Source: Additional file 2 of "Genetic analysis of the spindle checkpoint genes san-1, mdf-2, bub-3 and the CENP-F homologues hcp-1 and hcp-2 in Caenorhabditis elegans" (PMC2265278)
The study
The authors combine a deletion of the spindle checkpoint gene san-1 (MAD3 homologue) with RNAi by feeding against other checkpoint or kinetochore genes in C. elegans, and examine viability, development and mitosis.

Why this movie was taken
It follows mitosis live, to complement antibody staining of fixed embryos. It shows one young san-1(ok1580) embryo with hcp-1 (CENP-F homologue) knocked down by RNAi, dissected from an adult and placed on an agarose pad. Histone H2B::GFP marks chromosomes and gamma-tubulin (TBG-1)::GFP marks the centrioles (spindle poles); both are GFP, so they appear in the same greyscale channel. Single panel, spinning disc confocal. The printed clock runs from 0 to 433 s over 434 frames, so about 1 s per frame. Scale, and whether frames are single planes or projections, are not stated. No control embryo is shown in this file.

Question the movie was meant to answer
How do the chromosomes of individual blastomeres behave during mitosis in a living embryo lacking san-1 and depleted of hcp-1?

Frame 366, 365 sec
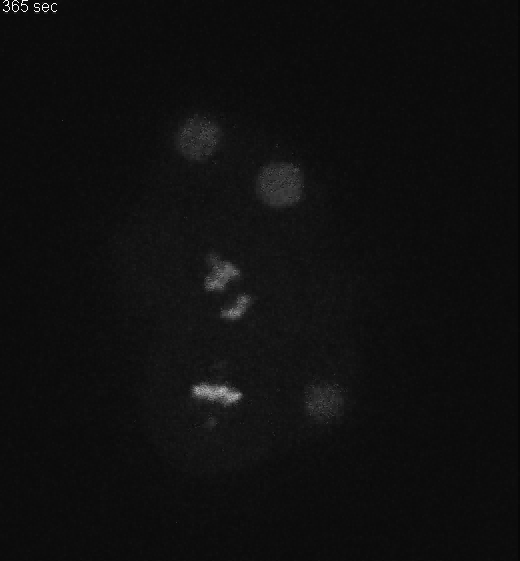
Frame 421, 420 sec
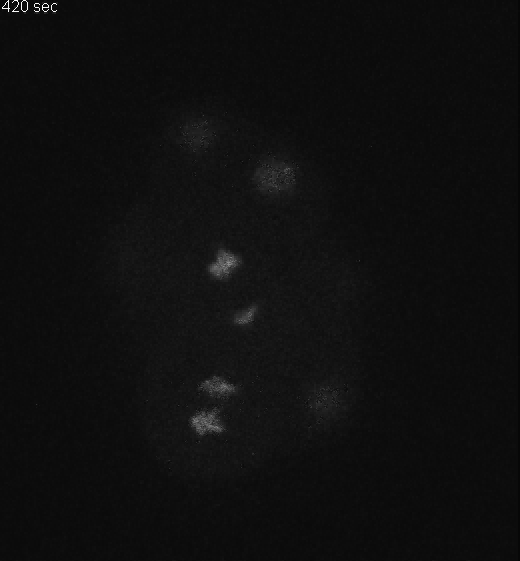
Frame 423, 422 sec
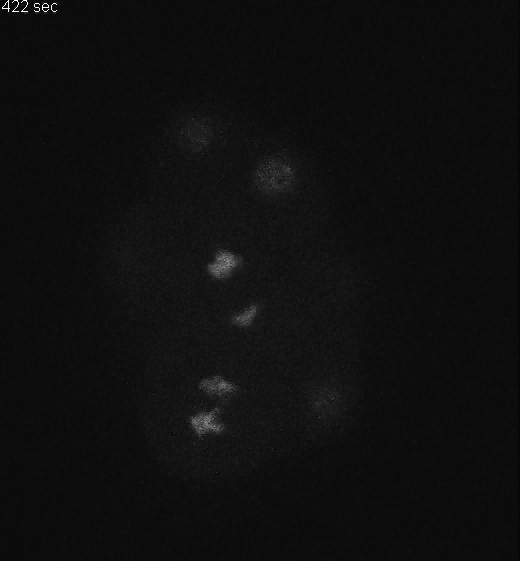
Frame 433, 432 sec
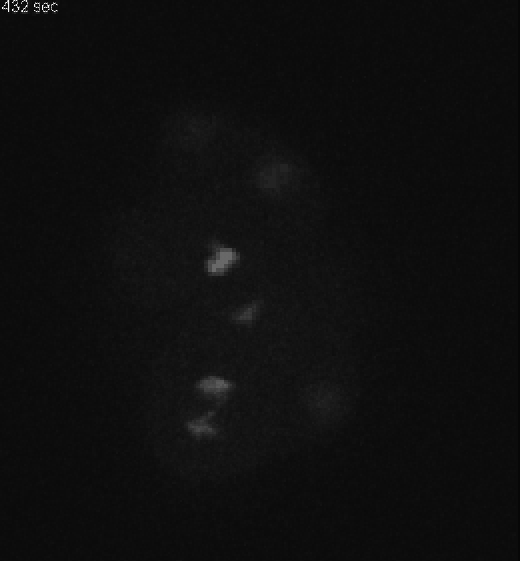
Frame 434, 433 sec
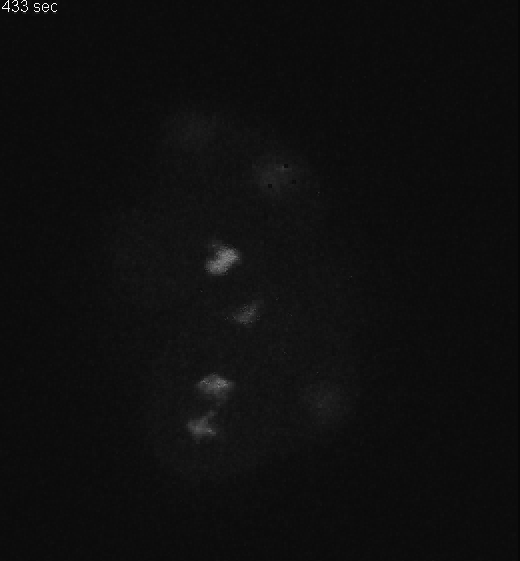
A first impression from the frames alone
Chromatin strand still links the end cell's sister sets about 45 s into anaphase. Seen in frames: two H2B::GFP sets are joined by a thin strand or projection from about 402 s. The projection on the set nearer the embryo's end keeps pointing at its sisters, and the link is clearest from about 427 to 433 s. The central cell shows a dark gap between its sets at a comparable time after separation. Established: merotelic attachment on holocentric chromosomes, or incomplete decatenation, can leave stretched chromatin in anaphase. Inference: this may be a segregation error in the san-1, hcp-1(RNAi) background. There is no control, focus shifts, and the movie stops before telophase, so neither cause nor outcome is known.

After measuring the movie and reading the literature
Chromatin bridge between separating chromosomes, already reported by authors
In one of two dividing cells of a single worm embryo lacking a checkpoint gene and depleted of a kinetochore protein, a thin strand of histone-labelled chromatin still appears to link the two separating chromosome sets when the movie ends; the authors say so in the text and in this movie's legend.

In one of the two dividing cells of one embryo, the chromatid sets stay joined by histone-positive chromatin that stretches as they part. No control embryo, second embryo, z-stack, kinetochore marker or telophase is available, so cause and outcome are untested.

What is seen: anaphase in the end cell begins near frame 388-390, so the last frame is about 44 s into anaphase. The weakest point of the link falls from 54 grey levels above cytoplasm at frame 403 to 6-10 at frames 421-434, with the sets 36-40 pixels apart. In each of eight late frames the best path across the gap is 5.8-10.1 levels above cytoplasm; none of 150 same-shaped strips of empty cytoplasm per frame exceeded 1.6. An oblique strand is visible directly and is present in frame 433, a compression refresh frame, so it is not residue from earlier frames.

One measurement limits the contrast with the central cell. Its gap also exceeds empty cytoplasm in all eight frames tested, by 2.2-6.4 levels. At similar spacing the eight-frame averages are 8.5 in the end cell and 3.5 in the central cell. The difference is therefore about 2.4-fold, plus shape: the central glow has no steady position and no visible strand. Earlier in anaphase the difference was larger, 26-54 against 7-12 levels. Glow from the sets could supply part of the late signal, and two overlapping arms cannot be excluded without z-stacks.

The likely cause, by inference, is faulty kinetochore-microtubule attachment when checkpoint and CENP-F-like functions are both reduced. Published work makes this plausible: HCP-1 and HCP-2 bring NUD-2 to kinetochores, embryos lacking NUD-2 show lagging anaphase chromatin in 4 of 20 against 0 of 18 controls, and removing the checkpoint raises missegregation at the 16-32-cell stage. Unresolved sister DNA remains possible. Transient VRK-1 strands in viable embryos are largely histone-negative, but a normal connection is not ruled out.

The finding is not new. The Results say one blastomere of this movie segregates normally and another shows 'abnormal chromosome segregation leading to anaphase bridging'. The legend names the bottom metaphase blastomere, which is the reader's end cell. The abstract and fixed-embryo data report the same class of defect. The first reader's caution about cause was right, and my measurements add only numbers for one cell.

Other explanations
1. Trailing arms or a transient connection within the normal range, about 15%. For: a fainter glow also spans the central gap in 8 of 8 frames tested; VRK-1-positive strands lasting 40-60 s occur in viable embryos. Against: those are largely histone-negative (under about 10% of chromosome signal), whereas this waist is about 10-19% and brighter nearer the lower set; the waist value alone is not far from that limit. Needs control blastomeres.
2. Unresolved catenation or a condensation defect, about 10%. For: would look the same. Against: my searches found no link of SAN-1 or HCP-1 to decatenation. Needs perturbation; not testable here.
3. Two opposed arms overlapping in the image with no continuous chromatin, about 5%. For: dim, slightly beaded waist. Against: present in 8 of 8 late frames. Needs z-stacks.
4. Compression or display artefact, under 2%. Against: present in refresh frame 433.
5. Gamma-tubulin signal, under 2%. Against: poles are round spots outside the sets; the strand grows from the parting plate.
(Rivals 1-5 are weighed against an attachment-error bridge; figures are rough judgements.)

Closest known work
PMC2265278 (source, opened): the same cell in the same movie, reported as anaphase bridging. Left as new: only intensity and timing numbers for one cell, not a biological finding.
PMC5818066 (opened, selected passages): nearest outside paper. Delta-nud-2 and rod-1(RNAi) C. elegans embryos with H2B::GFP show lagging anaphase chromatin/bridges, worse when the checkpoint is inhibited at the 16-32-cell stage; HCP-1/2 recruit NUD-2. Same class of defect; different gene perturbed.
PMC13760352 (opened, selected passages): VRK-1-positive anaphase strands, 40-60 s, largely histone-negative, in viable embryos; different label, low histone.
PMC2991249 (opened, selected passages): cyb-3(RNAi) kinetochore geometry; background only.
PMC6303103 (abstract opening only): BUB-1 promotes non-merotelic attachments in C. elegans embryos.
PMC3676706 was tried but is not in the open collection, so not used.

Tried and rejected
My earlier wording that the central gap falls to background was too strong: with a proper path null the central gap exceeds cytoplasm in all 8 frames tested; corrected to a roughly 2.4-fold difference plus a difference in shape.
The first segmentation of the central cell used too large a box and took the pole or the neighbouring cell for a sister set; discarded for that cell. In a check, central frames 325-331 and 367 still mis-segment and were not used, and the noise patch overlaps chromatin in central-cell frames, so those z-values were ignored; the nulls of checks replace them.
Compression residue was tested with refresh frames and rejected. Searches returned the source paper as the only direct hcp-1-with-checkpoint case among the titles retrieved; they cover open papers only.

